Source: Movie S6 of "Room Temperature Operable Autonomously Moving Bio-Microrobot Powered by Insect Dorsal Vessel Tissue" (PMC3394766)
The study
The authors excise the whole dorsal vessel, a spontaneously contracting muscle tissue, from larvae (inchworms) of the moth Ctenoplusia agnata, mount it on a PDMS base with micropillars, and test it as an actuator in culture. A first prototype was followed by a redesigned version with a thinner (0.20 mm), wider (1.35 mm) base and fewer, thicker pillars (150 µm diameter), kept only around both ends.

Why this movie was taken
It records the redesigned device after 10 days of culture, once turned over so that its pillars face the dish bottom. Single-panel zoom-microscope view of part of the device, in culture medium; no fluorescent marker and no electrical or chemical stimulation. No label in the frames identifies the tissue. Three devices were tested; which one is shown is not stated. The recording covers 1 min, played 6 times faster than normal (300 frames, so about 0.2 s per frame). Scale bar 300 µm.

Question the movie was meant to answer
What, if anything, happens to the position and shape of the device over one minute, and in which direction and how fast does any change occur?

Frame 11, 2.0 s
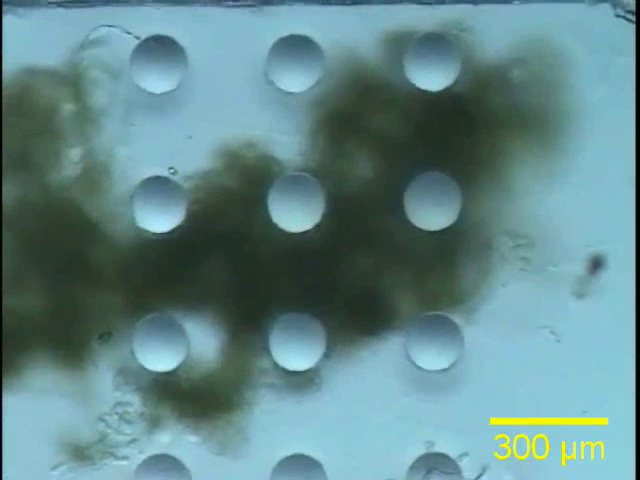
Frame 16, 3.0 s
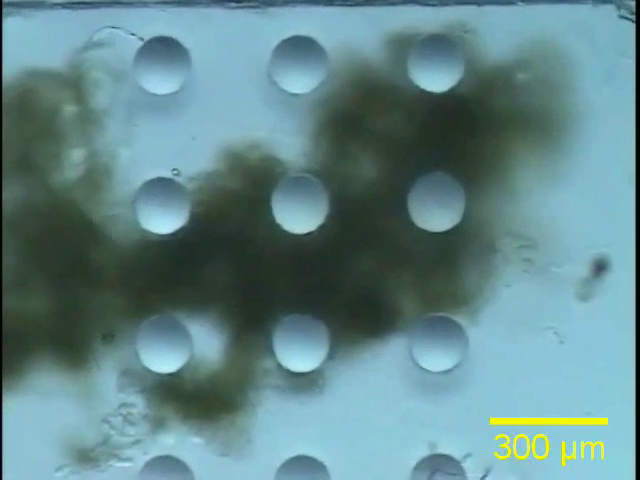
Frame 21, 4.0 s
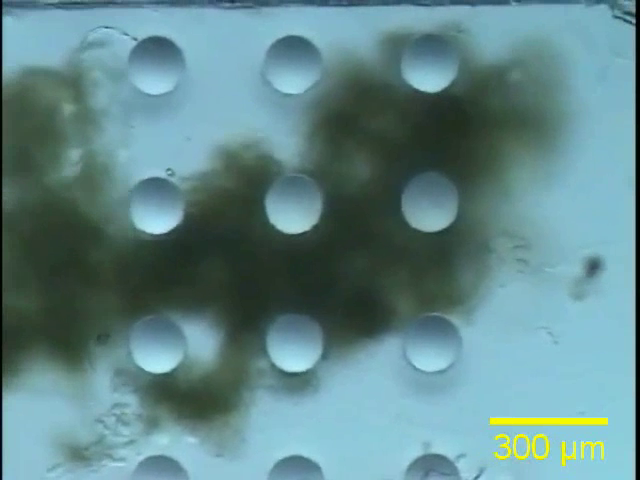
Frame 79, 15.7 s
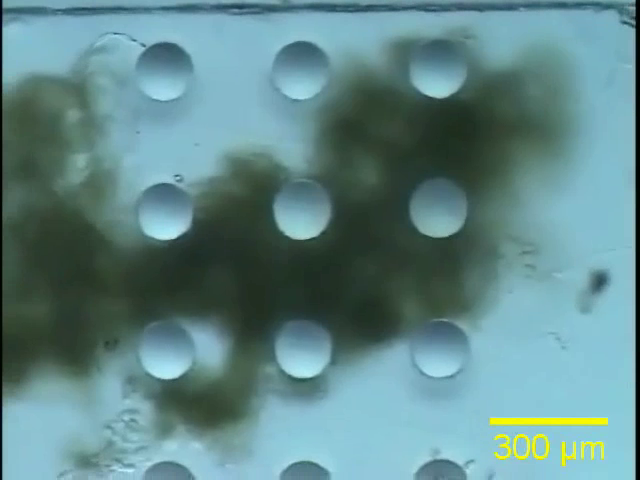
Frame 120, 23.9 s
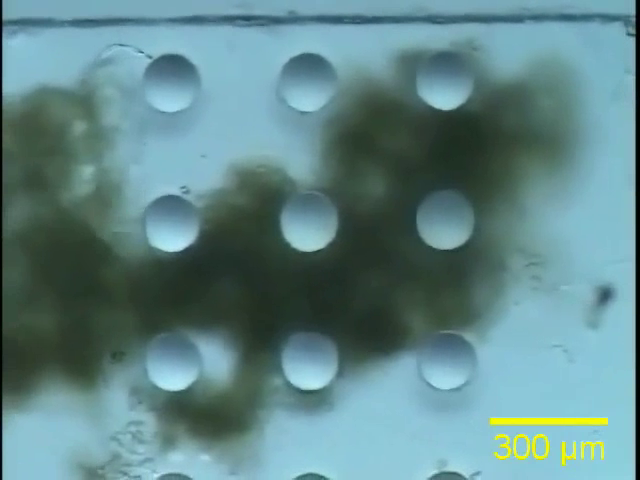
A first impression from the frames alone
The fast beat may also be locked, about three beats per sideways snap. Seen: the fast pull is described as about 1.4 s, but 0.2 s frames blur this value. Backward extremes at 49.2, 50.6 and 51.8 s average 1.3 s. Three beats of 1.31 s give the 3.93 s snap interval and six give the lobe interval. Inference: the three rhythms could be one beat with 3:1 and 6:1 subharmonics, so every third beat recruits extra tissue. Established: cardiac-type muscle can show subharmonic responses when some regions cannot follow every beat. A true 1.40 s period would instead give a non-integer 2.8 and favour separate pacemakers.

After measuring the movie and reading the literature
Fast beat is not locked throughout the minute
In this moth-heart-driven device the fast beat fits about three beats per sideways snap only late in the movie; over the full minute it falls about one beat behind, so it is not a fixed multiple of the snap, although a loose or passing link late on cannot be ruled out.

The question was whether the fast pull of the moth dorsal vessel, the sideways snap and the slow lobe are one beat with 3:1 and 6:1 subharmonics. What speaks for it comes first: in the last 20 s the fast beat cannot be distinguished from exactly six per lobe, three beats fall in 11 of 14 snap intervals, and lobe onsets cluster in fast-beat phase.

Over the full minute, however, locking fails. The pillars move as a rigid array, so tissue motion can be measured against them. The spectra show lobe 0.128 Hz, snap 0.256 Hz and fast beat 0.745 Hz, with a fourth rhythm near 0.422 Hz. Event timing gives 3.93 s between snaps and 7.85 s between lobes, so the slow pair is 2:1.

A joint fit gives 0.7435 Hz for the fast beat where locking requires 0.764 Hz; its second harmonic, halved, gives 0.7465 Hz. Letting the slow clock have any waveform does not rescue locking: adding a free fast beat still lowers the residual from 353 to 254, at 0.7445 Hz. Beats per snap average 2.911 +/- 0.052, a deficit of about 1.2 beats in 41, and the phase slips about one cycle in three signals. In 0-30 s the locked frequency explains almost nothing.

The first reader was misled by the window. The fast period was 1.38 s in the first half and 1.31 s in the last 20 s, so beats near 50 s do sit at about three per snap.

The limits are real. Simulated locked beats gave a frequency this low in 1.3% of runs, 4% with jitter. The integer count depends on which signal is used (three in 9 to 13 of 14 intervals). Lobe clustering survives two nulls (P 0.013 and 0.011) while snap clustering does not (P 0.096 and 0.103). Weak or intermittent coupling therefore keeps about 20%.

Separate regions pulling one base is the likelier cause, but this is inference: nothing electrical was recorded. The paper says the vessel often contracts out of synchrony and shows two pillar rates in Fig. 1; I find 0.91 and 0.74 Hz in Movie S1. Fig. 5 plots the Movie S6 path without beat timing. These numbers come from one device and one minute. Interest is low.

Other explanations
(1) Strict 3:1 / 6:1 subharmonic throughout. For: three beats in 11 of 14 snap intervals; 40-60 s is compatible. Against: one-cycle drift, second harmonic, 0-30 s fit, residual 353 against 254, simulations P 0.013 (0.04 with jitter). The fast period shortened about 4% while the lobe frequency barely changed (0.127 to 0.1285 Hz). About 5%.
(2) Weak or intermittent coupling with one slip and locking late on. For: lobe onsets cluster in fast-beat phase (R 0.71; P 0.013 with shuffled intervals; P 0.011 against an independent jittery clock); no detectable difference from 6 x lobe in 40-60 s. Against: snaps do not cluster (R 0.51, P 0.096 and 0.103); only 8 lobe onsets; one slip; several tests were made; a fast beat that simply speeds up would give the same late match. About 20%.
(3) The fast peak is distorted by base motion or lobe harmonics. For: the fitted sixth lobe harmonic is not small (0.30-0.46, against 0.39-0.59 for the fast beat), although it may be absorbing the late speed-up. Against: the free frequency stays at 0.7445 with that harmonic included. About 5%.
Unresolved: whether snap and lobe are two tissues or one unit with a weak and a strong beat.

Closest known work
PMC3394766 (the source paper, the only paper opened): same tissue; two pillar groups contract at different frequencies on one vessel. It differs in being the uninverted prototype, 10 s of data, two rhythms, and no test of integer ratios in Movie S6. Left as new: only the measured rhythms and the failed whole-minute locking test on one redesigned device. Searches for insect-heart pacemakers, dorsal-vessel actuators, N:M locking and heartbeat patterns returned no nearer paper. PMC9010850 (entrainment review) and PMC6121077 (mosquito heart) were seen as search openings, not opened. The authors' earlier dorsal-vessel papers (refs 20-23) were not found.

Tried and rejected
Tissue patches at right, below and lower left lost tracking or met the scale bar late on; right and below were not used, but Tlowleft_y was kept in the joint fit although its patch match fell to 0.72. The single-signal fit on base_x gave a poorly defined fast frequency (0.724, sd 0.011) and there the locked model, with more terms, fitted slightly better (R2 0.596 against 0.588); Tleft_x gave 0.761, close to locked, but its match failed early (0.72); both were left out of the joint fit. Half-movie fits of the 2.37 s rhythm were inconsistent and one hit the edge of the search range. PCA of Movie S1 showed only drift, so pillars were tracked instead. Snap phase clustering looked significant with a naive Rayleigh test but not against shuffled or clock nulls. The speed-up of the fast beat is suggestive: P 0.013 under a constant-frequency null in the joint fit, about 1.7 sd in the beat-count version. Not possible here: an electrical or calcium recording, a longer movie, or the other two devices.

